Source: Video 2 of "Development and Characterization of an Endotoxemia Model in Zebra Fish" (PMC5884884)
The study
The authors inject a single dose of bacterial lipopolysaccharide (LPS, from Pseudomonas aeruginosa) directly into the bloodstream of zebrafish larvae at 3 days post fertilization, and follow how the living animal responds over the next hours and days. Control larvae are injected with PBS. The standard dose is 25 ng in 1 nl.

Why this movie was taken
It belongs to the basic description of the model and looks at blood circulation in the caudal artery and vein at 24 hours post injection (hpi). The images are greyscale and look like transmitted light; no fluorescent marker is mentioned, and the genotype is not stated. Three panels are stacked: a PBS-injected larva (top) and two different LPS-injected larvae (middle and bottom), each with a printed label. Red arrows in the middle panel were added by the authors to mark sites of interest. The printed clock runs from 00:00 to 00:36 over 37 frames; its units are not stated (probably min:s). Scale bar 100 µm.

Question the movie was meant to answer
24 h after injection, what is the state of blood flow in the tail vessels of LPS-injected larvae compared with a PBS-injected larva, and does it differ between individuals?

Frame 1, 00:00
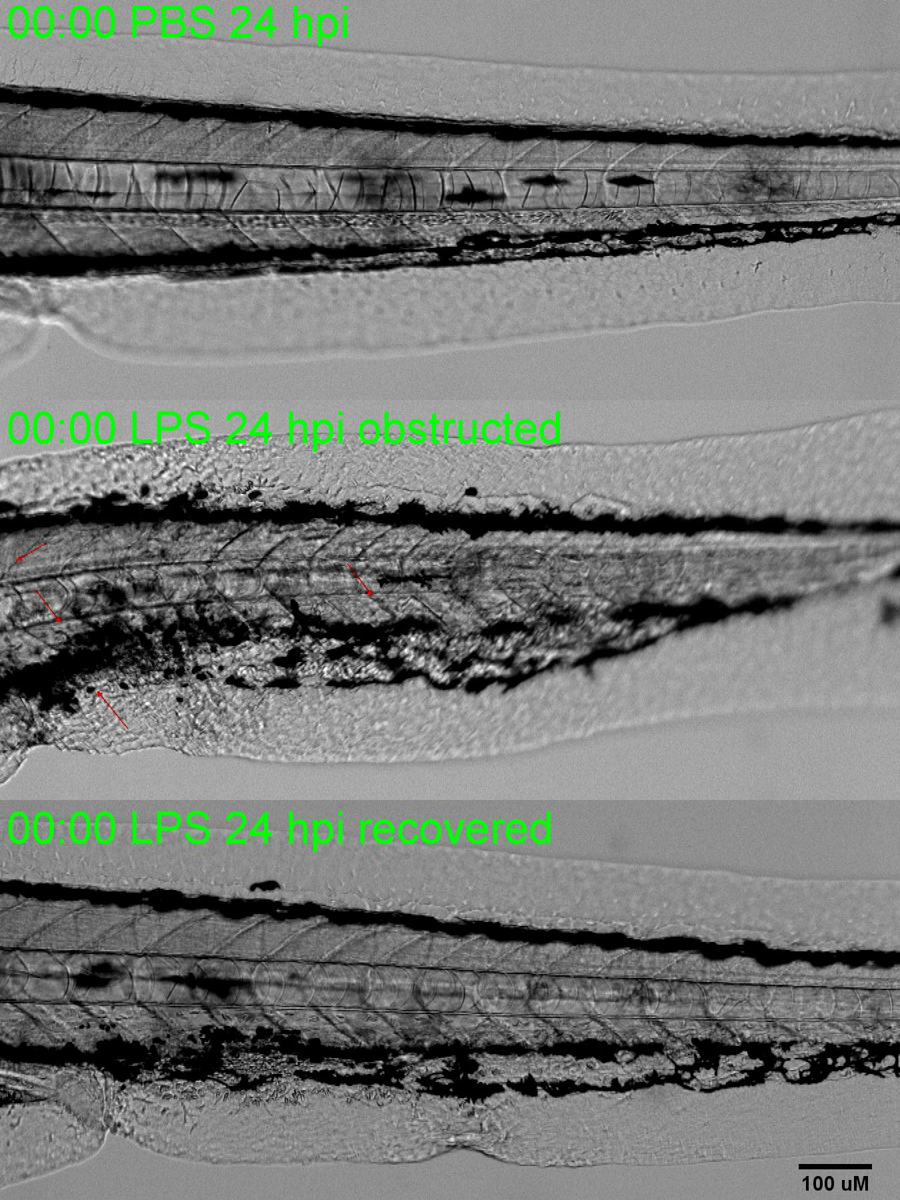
The larval tail is a closed vascular loop at 4 days of age. Heart-driven blood runs tailward in the caudal artery, just beneath the notochord, and returns headward in the caudal vein, below it among the blood-forming tissue. Nucleated red cells make the flow visible without a label. Intravascular LPS activates leukocytes and endothelium; in endotoxemia generally, this can make vessels leak, promote clotting and slow perfusion. The movie tests whether blood still moves here a day later, but a single frame cannot show flow.

The PBS larva has an orderly tail: straight notochord, regular chevron-shaped muscle segments, compact pigment-cell stripes and a smooth fin fold. Fine granules line up beneath its notochord, probably red cells filling the artery.

The larva labelled obstructed is badly disturbed. Its ventral tissue is deep and coarse, pigment cells are ragged with dark fragments beyond the stripe, and the fin fold near the vent is roughened. Oedema, tissue damage or stalled blood cells could each contribute. The authors' arrows mark sites to watch for movement.

The larva labelled recovered keeps a well-ordered notochord and muscle, though its ventral pigment is irregular and its fin fold is notched. The two LPS larvae therefore already differ in tissue integrity; whether flow differs too remains open.

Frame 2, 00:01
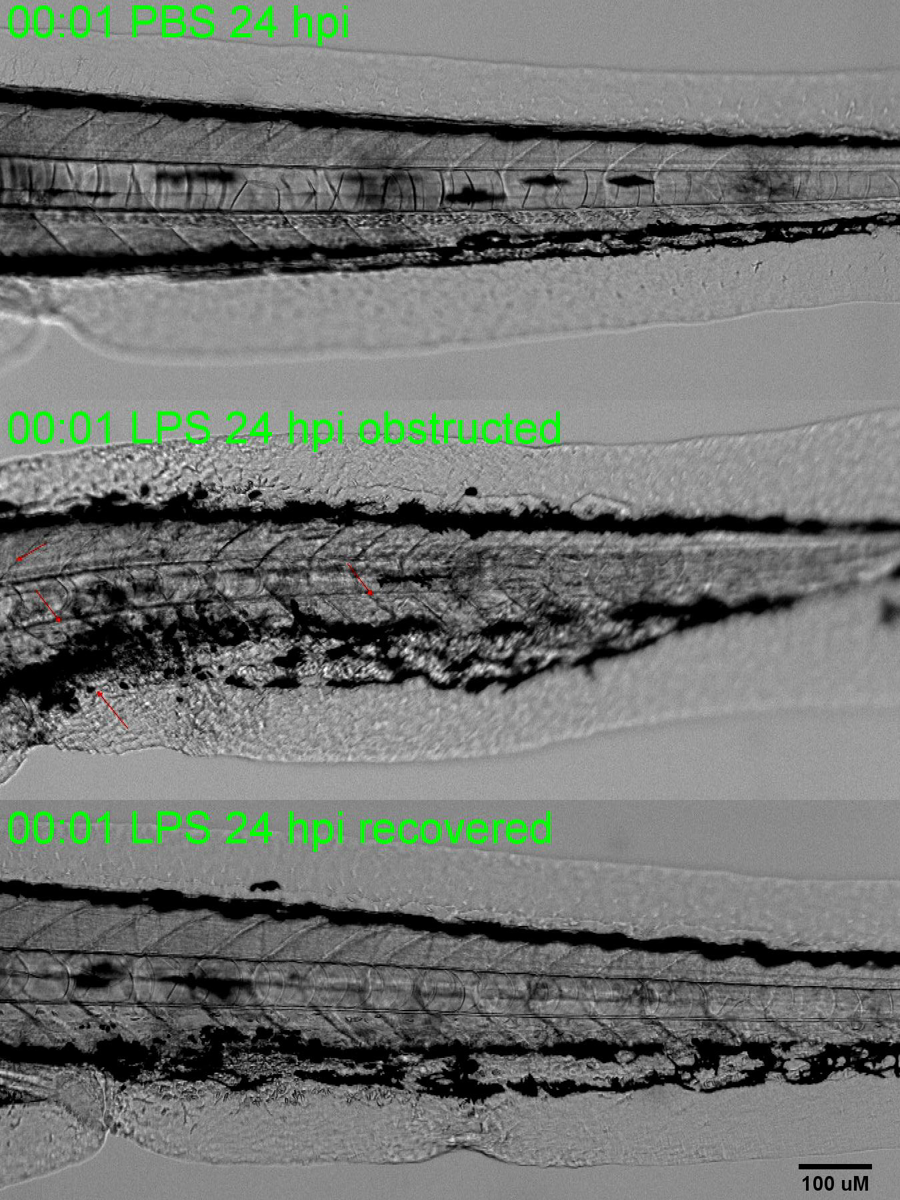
Blood moves in all three tails over this first step, while muscle, notochord and pigment cells hold still around it. In the PBS larva, the red-cell pattern of the caudal artery is completely replaced, and the vein between the ventral pigment stripes changes with it. In healthy larvae of this age, arterial red cells peak at several hundred micrometres per second or more in the tail (PMC9251365). If the clock counts seconds, none of the cells seen now need be those seen before, so direction cannot be read.

The recovered larva does the same: small oval profiles beneath its notochord, probably red cells, are replaced within one step, and its vein changes too.

The obstructed larva behaves differently. Its arterial cells have not been replaced. In the stretches of artery visible between pigment patches, the same cells have shifted together by about 6 µm, roughly a cell's width, toward the head, against normal arterial flow. Blood there is displaced rather than streaming. The dark fragments near the ventral arrow keep their positions and are probably pigment, but beside them the grain changes, so some cells probably still move near the vent.

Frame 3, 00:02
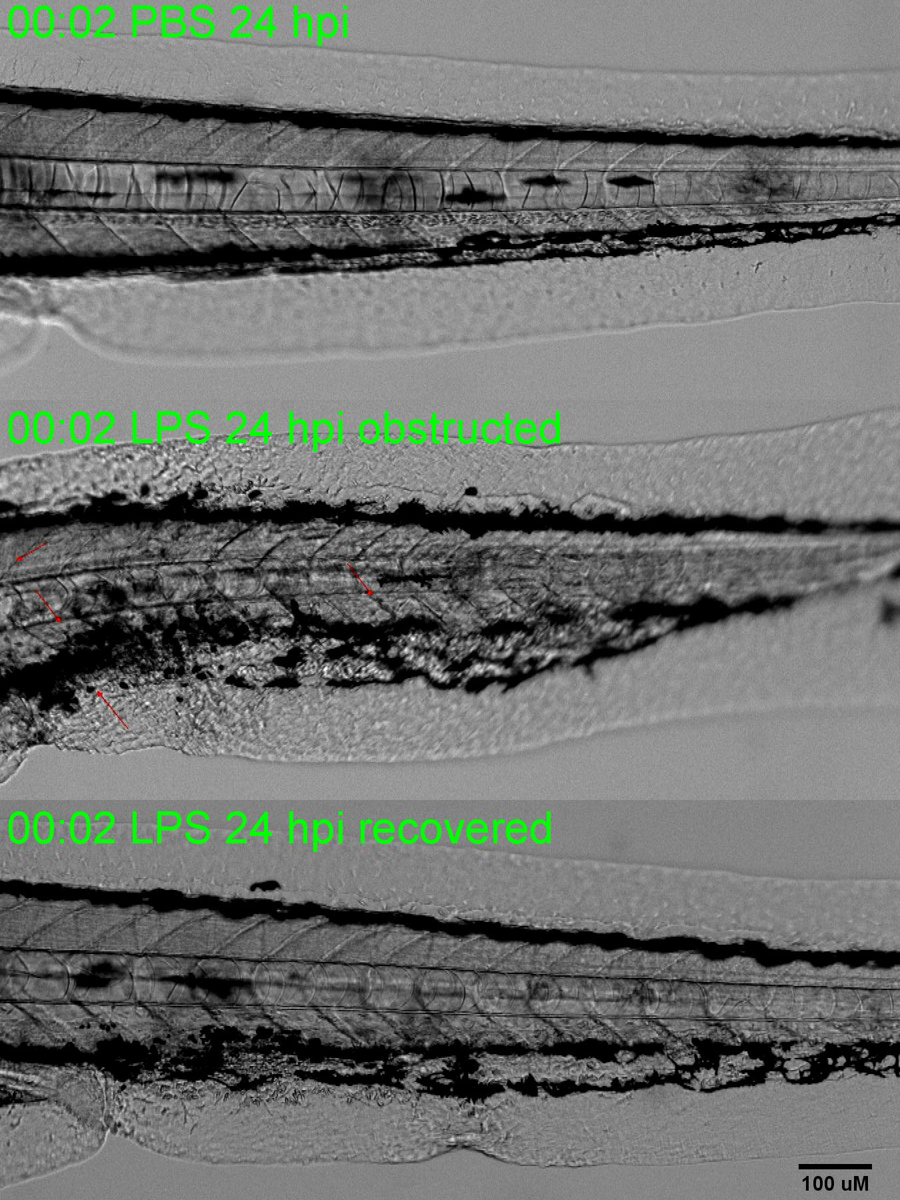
Blood runs through the PBS larva's caudal artery and also through its vein. Beneath the notochord the red-cell pattern has again been replaced along the whole visible length, and the venous channel between the ventral pigment stripes changes as well, while muscle, notochord and pigment cells stay in place. The cells cannot be matched one to one, so neither direction nor speed can be read; tailward flow in the artery is known anatomy. The recovered larva's artery and vein renew their cells in the same way, so it too is perfused.

In the obstructed larva, the arterial column has moved back toward the tail by about 3 µm after the headward shift a frame earlier. Different stretches of the artery take this step together, which points to one connected column rocking in its vessel. Rocking needs a force, most likely pulse pressure from a beating heart, and suggests that the column cannot run on freely. The coarse ventral tissue in the middle of its tail, where the vein and its plexus should lie, stays still.

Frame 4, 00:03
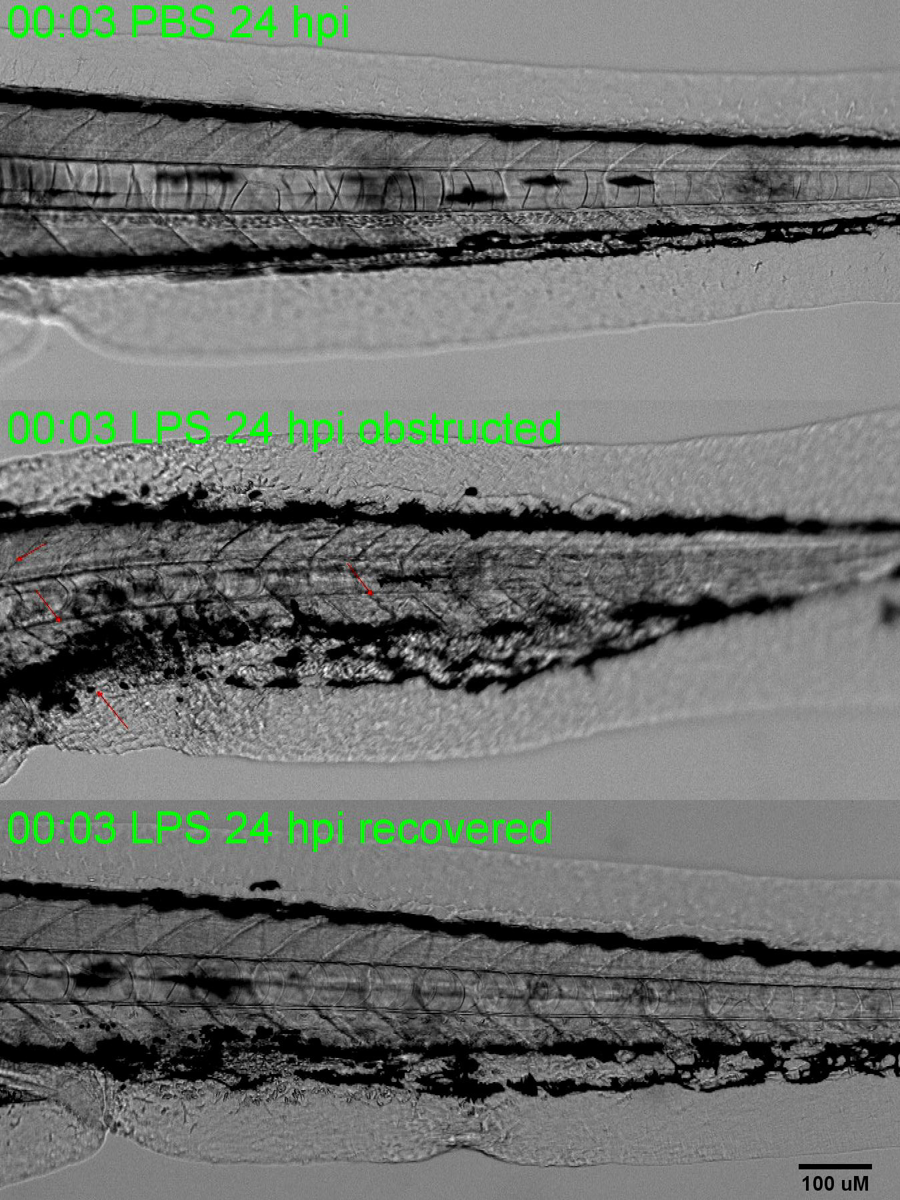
The recovered larva's tail remains perfused as an open circuit. Along its caudal artery the oval profiles and fine grain are replaced again, and the channel between its ventral pigment patches, where the caudal vein runs, changes about as strongly, while the notochord, muscle boundaries and pigment cells hold still. Red cells passing down the artery and back through the vein explain this best. They are too fast to match between frames, so speed and direction stay unknown. The PBS larva's artery and vein renew their cells in the same way.

The obstructed larva's arterial column barely shifts, by a micrometre or two toward the head, and its cells remain recognizable from the frame before. Near the ventral arrow by the vent, the grain among the pigment fragments changes well above the level of the still fin fold, so blood cells probably move there. The contrast between the two LPS larvae is therefore one of perfusion as well as tissue integrity: renewal in one, and a nearly trapped column in the other.

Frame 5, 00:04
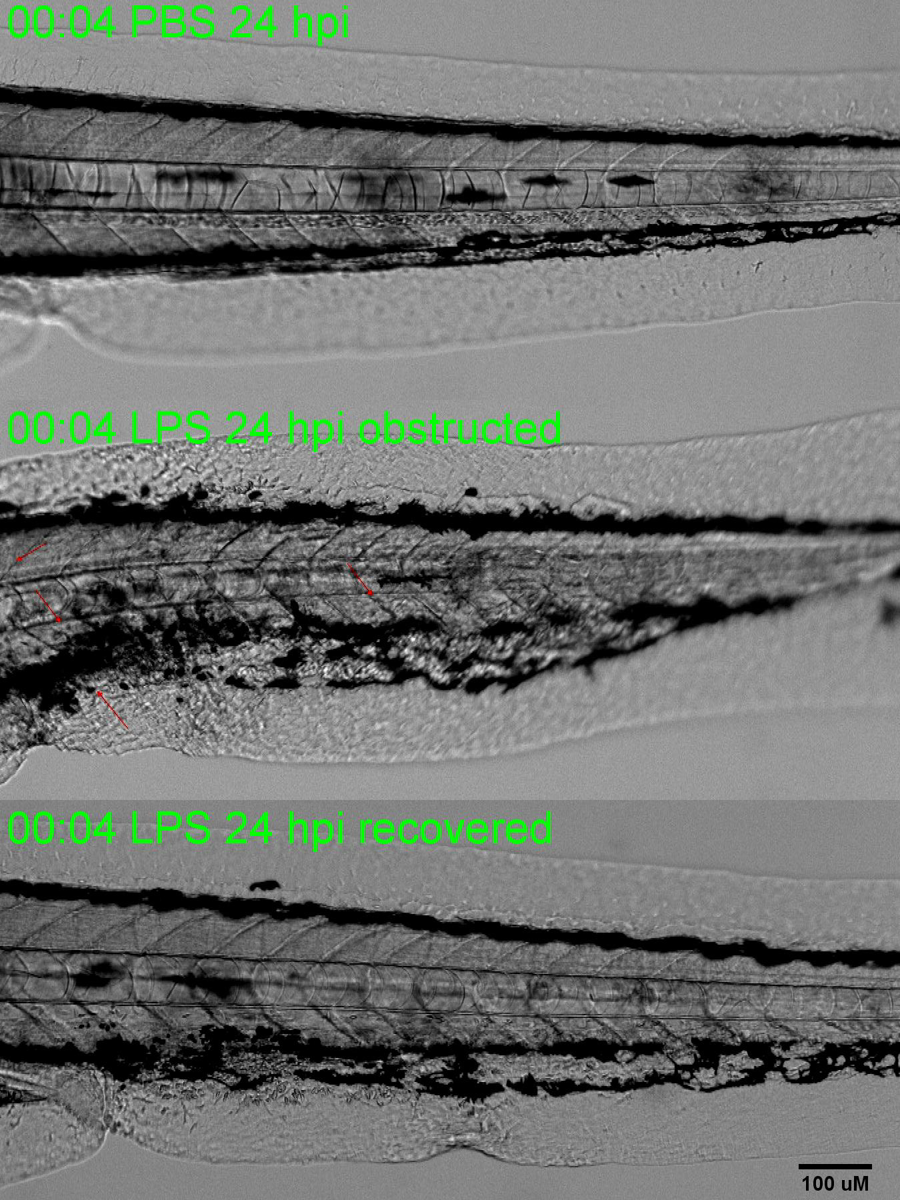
Red cells keep streaming through the PBS larva's tail. Its arterial column is filled along its length yet completely renewed, and the vein between the ventral pigment stripes changes too, so the return path is open. Over these first frames more than a dozen intersegmental vessels also flicker with passing cells, which shows that the side branches crossing the muscle are perfused. The recovered larva's artery and vein again renew their cells.

The obstructed larva's arterial column slips about 4 µm further toward the head, again with its cells recognizable and its separate stretches moving together. Across the muscle, only one intersegmental vessel shows any passage: close to the dorsal arrow at the vent end, a dark cell now appears. All the segments tailward of it stay silent. Blood therefore still reaches the front of this tail, while the branches behind receive none that can be seen. A block further along the circuit would explain both the silent branches and a column that slides without being replaced, but a clot, swelling and low driving pressure remain possible causes.

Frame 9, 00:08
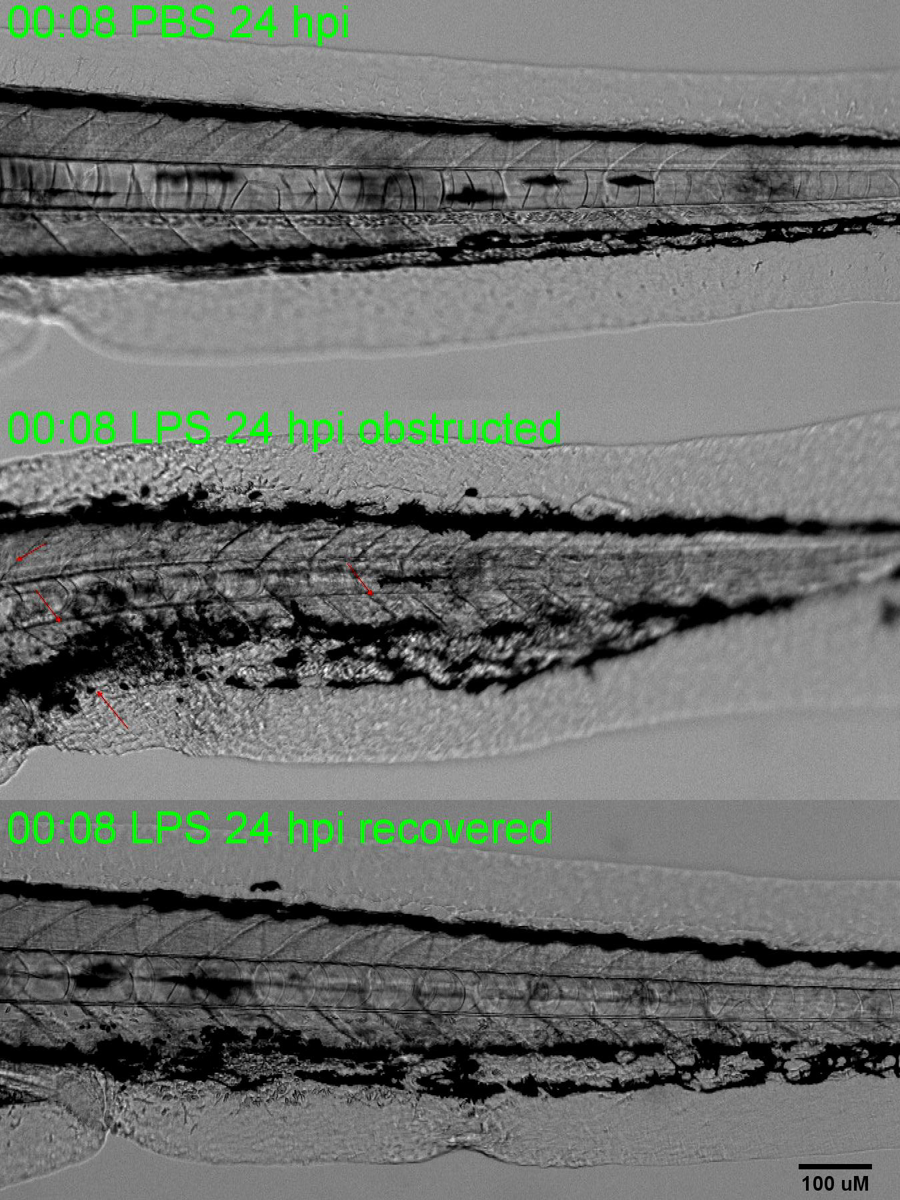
The obstructed larva's arterial blood is trapped but not still. Over this interval its column pauses for a frame, rocks, and ends about 8 µm further toward the head, in the reverse of normal arterial direction. The same cells can be followed from frame to frame. If the clock counts seconds, four seconds have passed with almost no delivery, whereas normal arterial blood would have crossed the whole field. The shifts are largest toward the vent and shrink toward the tail tip, as expected of a column pushed from the heart side against a closed or very resistant far end.

The blood in the front of this tail is more mobile: single cells pass along the intersegmental vessel by the dorsal arrow, and cells probably move in a channel by the ventral arrow. The coarse tissue of the mid-tail venous region stays as still as muscle, so stasis there is likely, though pigment could hide flow.

In the PBS larva, artery, vein and intersegmental vessels all keep renewing their cells. The recovered larva's artery and vein do too, and a few of its intersegmental vessels carry passing cells.

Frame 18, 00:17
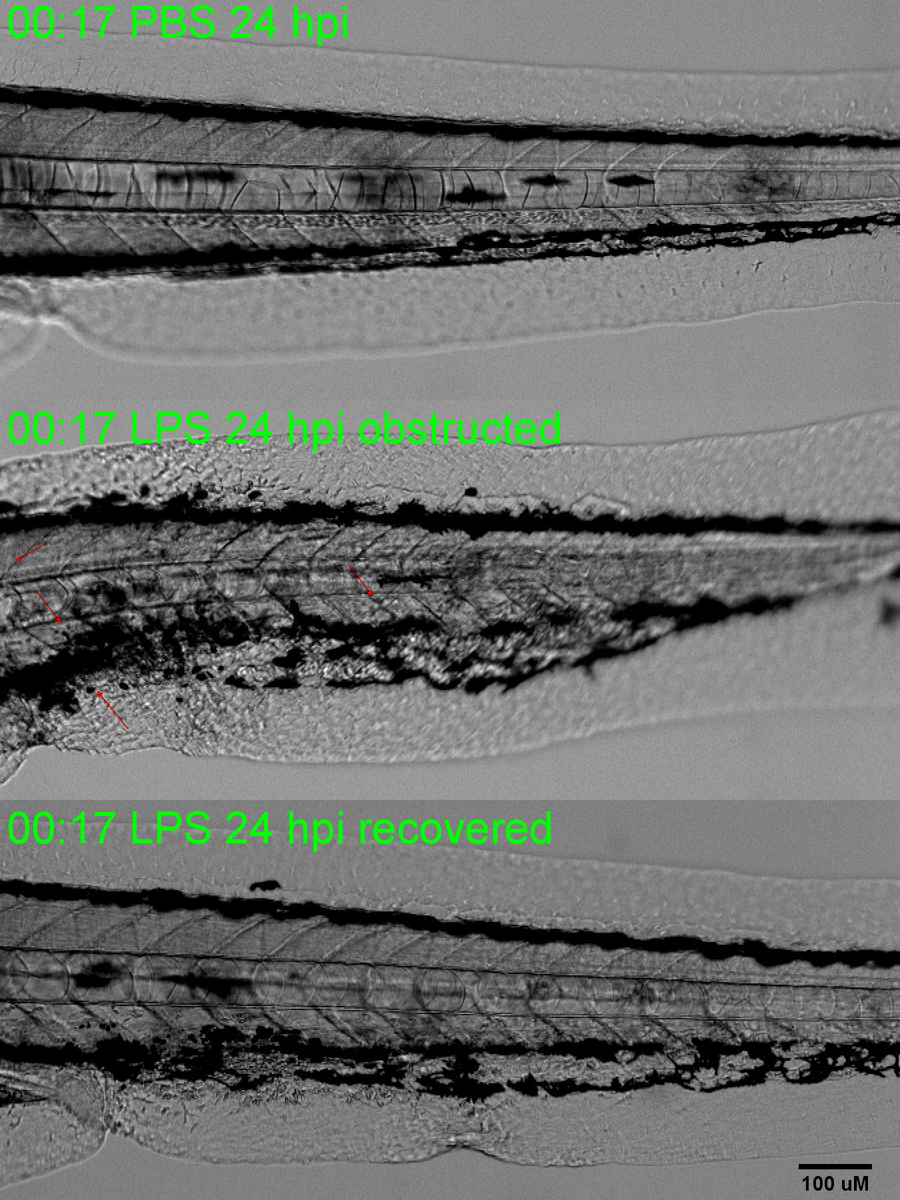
The obstructed larva's arterial column now rocks back and forth, repeatedly moving about 6 µm tailward and then headward again, with almost no net progress. Several stretches of artery swing in step while the muscle around them is motionless, so body movement is not the cause. Pulse pressure probably still reaches this segment, so the heart has not simply stopped; the swings are smaller toward the tail tip, which favours an obstruction downstream. The rocking recurs about every three frames, but at heart rates normal for a larva, a frame each second would sample only some beats, so its true rhythm cannot be read.

Single cells appear and disappear in the vessel by the dorsal arrow. In the channel by the ventral arrow, movement slackens around 00:10 and then resumes, so flow near the vent is intermittent. The mid-tail venous tissue remains still. Stable muscle is no proof of perfusion, since young zebrafish survive for days without circulation (PMC7554775).

The PBS and recovered larvae keep renewing the cells in artery, vein and intersegmental vessels, although the recovered larva shows fewer active segments.

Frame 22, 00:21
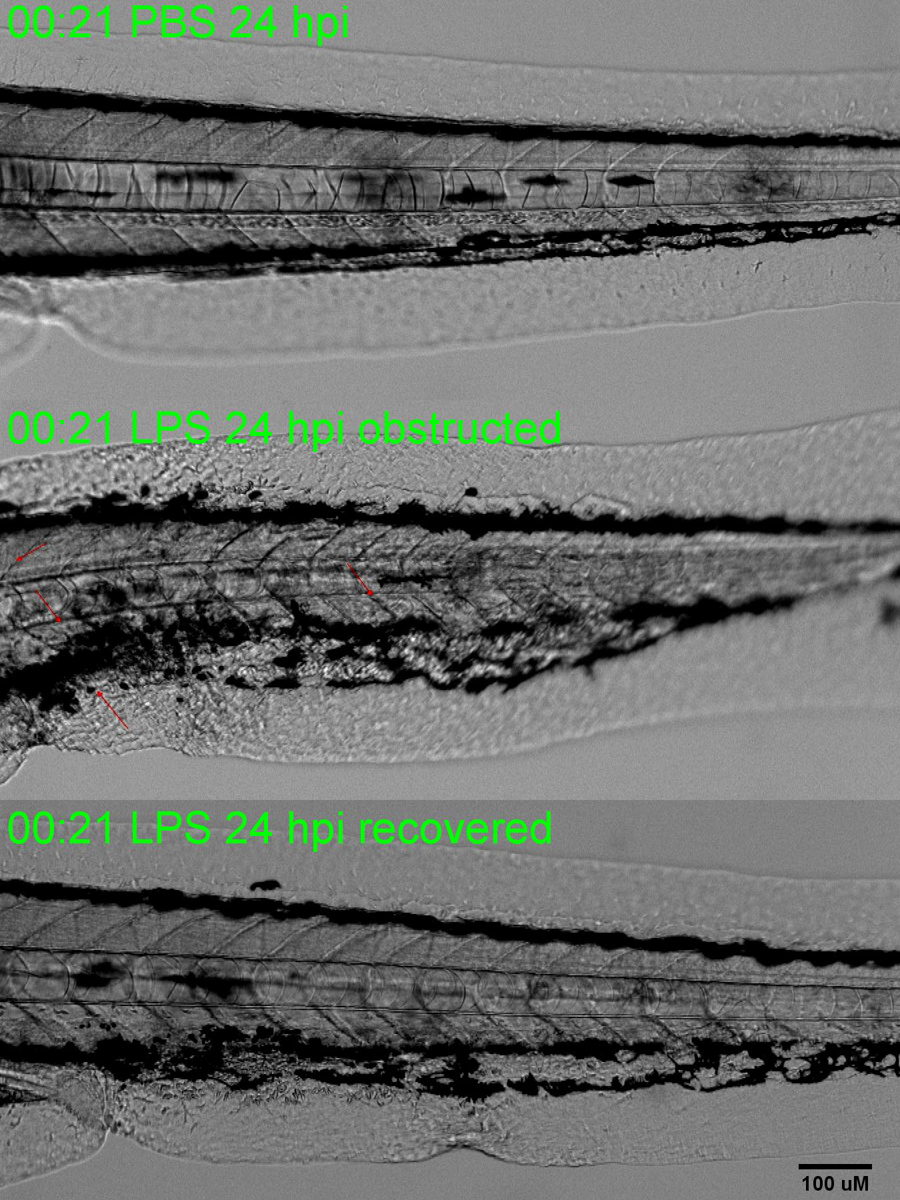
The trapped blood in the obstructed larva stalls and then turns. From about 00:18 to 00:20 the arterial column scarcely moves, no more than a micrometre or two per frame; at 00:21 it jumps about 6 µm toward the tail. The pause affects the separate stretches together and then ends, so the cells were not fixed in a rigid clot there. A changing balance between pressure at the two ends would explain it, but what shifted that balance is not visible.

Beside the ventral arrow near the vent, the channel in which cells had been moving quietens over the same frames, almost to the level of still tissue by the end. A plug, a redirected stream or a falling pressure could each do this. Cells still pass along the intersegmental vessel by the dorsal arrow, so some blood continues to reach the front of the tail.

The recovered larva's artery and vein keep renewing their cells, as do the PBS larva's, and both show active intersegmental vessels, more of them in the PBS larva. Venous return is therefore open in both.

